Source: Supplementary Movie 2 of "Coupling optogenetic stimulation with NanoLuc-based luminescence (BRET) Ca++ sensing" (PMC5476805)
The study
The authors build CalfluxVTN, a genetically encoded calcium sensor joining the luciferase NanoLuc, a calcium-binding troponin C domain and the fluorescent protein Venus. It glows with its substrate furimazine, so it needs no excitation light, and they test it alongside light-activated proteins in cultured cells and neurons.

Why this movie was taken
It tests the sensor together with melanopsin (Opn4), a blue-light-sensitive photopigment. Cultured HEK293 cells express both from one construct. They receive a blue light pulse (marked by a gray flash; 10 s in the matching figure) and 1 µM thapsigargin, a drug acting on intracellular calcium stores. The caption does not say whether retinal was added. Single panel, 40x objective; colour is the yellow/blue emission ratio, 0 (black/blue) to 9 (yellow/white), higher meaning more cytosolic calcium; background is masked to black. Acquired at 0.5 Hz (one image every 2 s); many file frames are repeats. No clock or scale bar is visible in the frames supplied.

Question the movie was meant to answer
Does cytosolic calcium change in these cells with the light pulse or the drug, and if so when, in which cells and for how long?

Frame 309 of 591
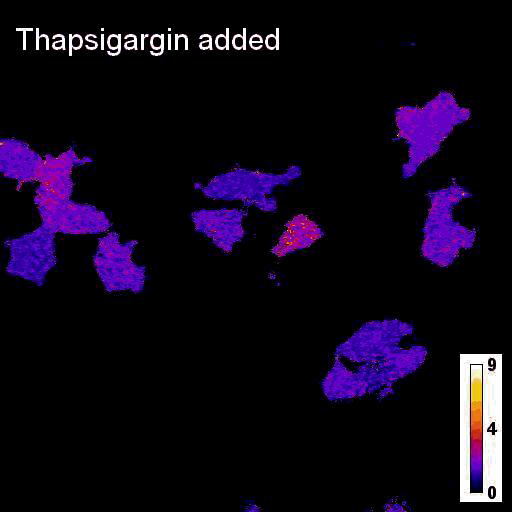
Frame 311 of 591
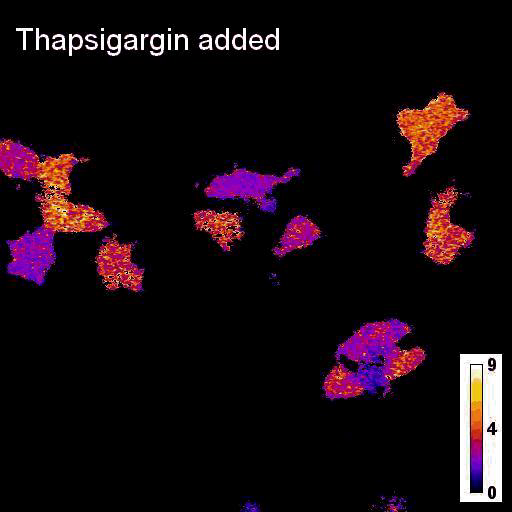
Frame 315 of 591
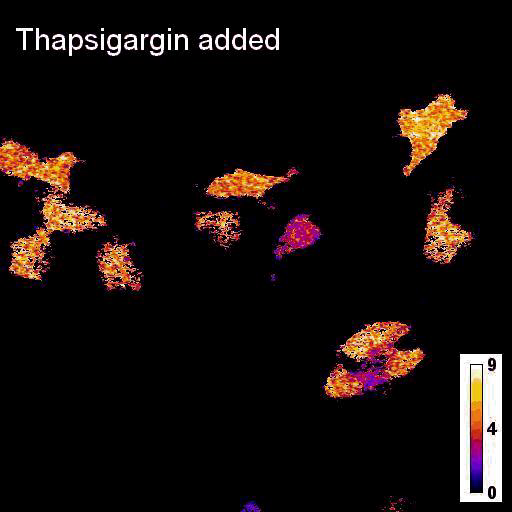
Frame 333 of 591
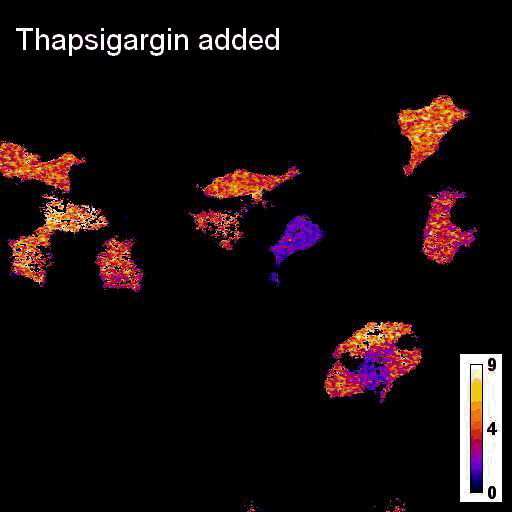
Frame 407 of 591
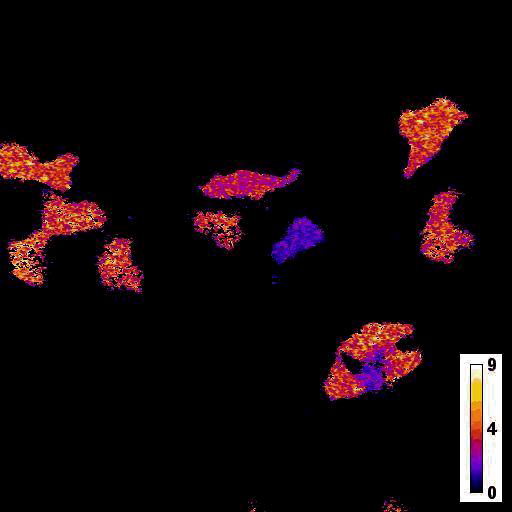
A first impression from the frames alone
The first cell to respond to the drug addition has a small, aborted rise and then climbs alone minutes later. Seen: this cell responded weakly to light, yet its ratio jumped to about 2.3 one image before the thapsigargin label. It was overtaken within 4 s, levelled near 3.5 and fell to about 1.4 by 371-407. From about 415 to 475 it rose again to nearly 3 while most larger cells were declining. Inference: two processes may be separated in this cell. A brief release triggered by the addition could be cleared almost completely, followed by late store depletion and entry. Slow drug action or late failure of export would also fit. Its outline was still well filled early in the climb, so dimming alone is a poor explanation; later thinning makes the plateau less certain.

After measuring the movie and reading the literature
One cell's calcium falls, then climbs minutes later
After a drug that empties internal calcium stores was added, one small cell gave an early, small calcium rise, fell most of the way back to rest for between one and a half and three minutes, and then climbed again while its neighbours were declining, an extreme version of the dip and rebound seen across the whole field.

The tests that would settle the cause cannot be run on this movie: vehicle added in darkness, calcium removed or Orai blocked at the climb, a store sensor, and the two raw channels. What follows is therefore a measured pattern in one cell and an untested reading of it.

Thapsigargin blocks the pump that refills the endoplasmic reticulum, so calcium leaks out and, as the store empties, enters from outside (established knowledge). I decoded the colours to ratio and traced 14 regions. The target rested at 0.81, was at 1.96 in frame 308 and peaked at 3.31; 12 of 14 regions peaked at 5.5-6.5. It then fell until only 12% of its rise was left, while the other 13 regions kept 31-72%. From frames 424-426 it rose, paused, and reached about 2.9 by 478-488. Between frames 412-420 and 475-490 it gained 1.61; 12 regions fell and one dim patch gained 0.15.

Its early start is real relative to the others, but not before the drug: all 14 regions step at frame 308, so the label is late. Dimming does not explain the climb: at equal lit area the ratio was 0.81 before the drug and about 2.75 later, and a core that stayed filled rose from 1.34 to 2.05. The final plateau rests on fewer pixels.

The first reader treated the cell as a lone case. In fact all 14 regions dip and rebound; the target is the extreme. Several measurements cut against a simple story. The trough is above rest. The other 13 regions dip together at frames 339-355, yet the target starts its rebound about 70 frames later, so it may be a different event. Its lit area shrank while most regions gained area, which keeps late damage possible. The abrupt start with a pause could be a spike on a slow rise.

The first phase may include a response to the addition. Melanopsin groups rise faster in Fig. 5c. But light responses here ended in 4-18 s, and vehicle did nothing in HeLa cells lacking melanopsin.

Fig. 5b shows this cell only around the light pulse, and Fig. 5c stops near frame 425, so the climb is not plotted. Supplementary Fig. 5 already shows uneven latencies and second humps. No other movie contains thapsigargin.

What remains new is one cell with an early peak, a deep gap and a late climb. It is real, unremarked and unexplained, and its interest is modest.

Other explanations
Not mutually exclusive; percentages are judgements.
1. Early rise due to the act of addition (stray light on melanopsin, or mechanical/ATP), late rise due to drug: about 35%, concerns the first phase only and is compatible with the main reading. For: step in all 14 regions at 308; both melanopsin groups in Fig. 5c rise faster than both groups without it. Against: light responses returned to within 0.2 of rest in 4-18 s, whereas after addition 11 of 14 regions stayed above 3 for at least 200 s; some melanopsin-free cells in Supplementary Fig. 5a rise at once; vehicle gave no rise in HeLa cells without melanopsin (Fig. 3c,d), which speaks against handling but not against light.
2. Spontaneous or regenerative calcium events after the drug: about 15%. For: abrupt onset, late bumps in '2c'. Against: plateau lasts minutes.
3. Late failure of export or cell damage: about 12%. For: lit area falls from 1474 (frames 345-420) to 995 (475-490) while the other regions, bar the dim centre, gain area. Against: ratio levels off and declines slowly, and blue loss is expected when calcium rises.
4. Slow drug access: about 8%; hard to square with being first to respond.
5. Masking or substrate artefact as whole cause: about 5%; contradicted by 0.81 versus 2.75 at equal area.
6. Neighbour bleed or drift: about 3%; the cell is isolated.

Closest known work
Nearest opened paper: PMC5476805 (source). Same sensor, cells and drug; Supplementary Fig. 5a,b already shows uneven latencies and second humps. What is left as new is one identified cell with an early peak, a gap at 12% of that peak and a late climb.
PMC10805320 (opened, passages): thapsigargin-evoked entry in HEK293, calcium add-back, population traces; no single-cell sequence in the passages read.
PMC6125598 (opened, passages): IP3-receptor agonists versus thapsigargin in HEK293; no delayed second rise in the passages read.
PMC3619500 (opened, passages): melanopsin raises calcium in HEK293; bears only on the stray-light rival.
PMC3716919 (abstract only): release then entry, to a muscarinic agonist.
Delayed pump modulation after store-operated entry in T cells is recalled; a targeted search did not return the paper, so it is a lead only.

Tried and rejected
Dimming as cause of the late rise: rejected by area-matched and fixed-core comparisons. Travelling wave: none resolved along the long axis. Response before the drug: label lag, all 14 regions step at 308. Duplicate or spliced frames: only the light card repeats, 153-156. Light-response size as predictor of the drug response: weak, r = 0.29 over 14 regions. The second-peak column of a check was cut off by its window; replaced by a check. Dim cluster centre as a second case: not counted because of possible bleed, and its late change is only +0.15. Fig. 5c could not be matched by eye and was not digitised. Nine literature searches gave no direct precedent, which is weak evidence of absence. My first filing said 'partly supported' for the two-process reading; lowered to 'cannot tell' because no test here separates release from entry.

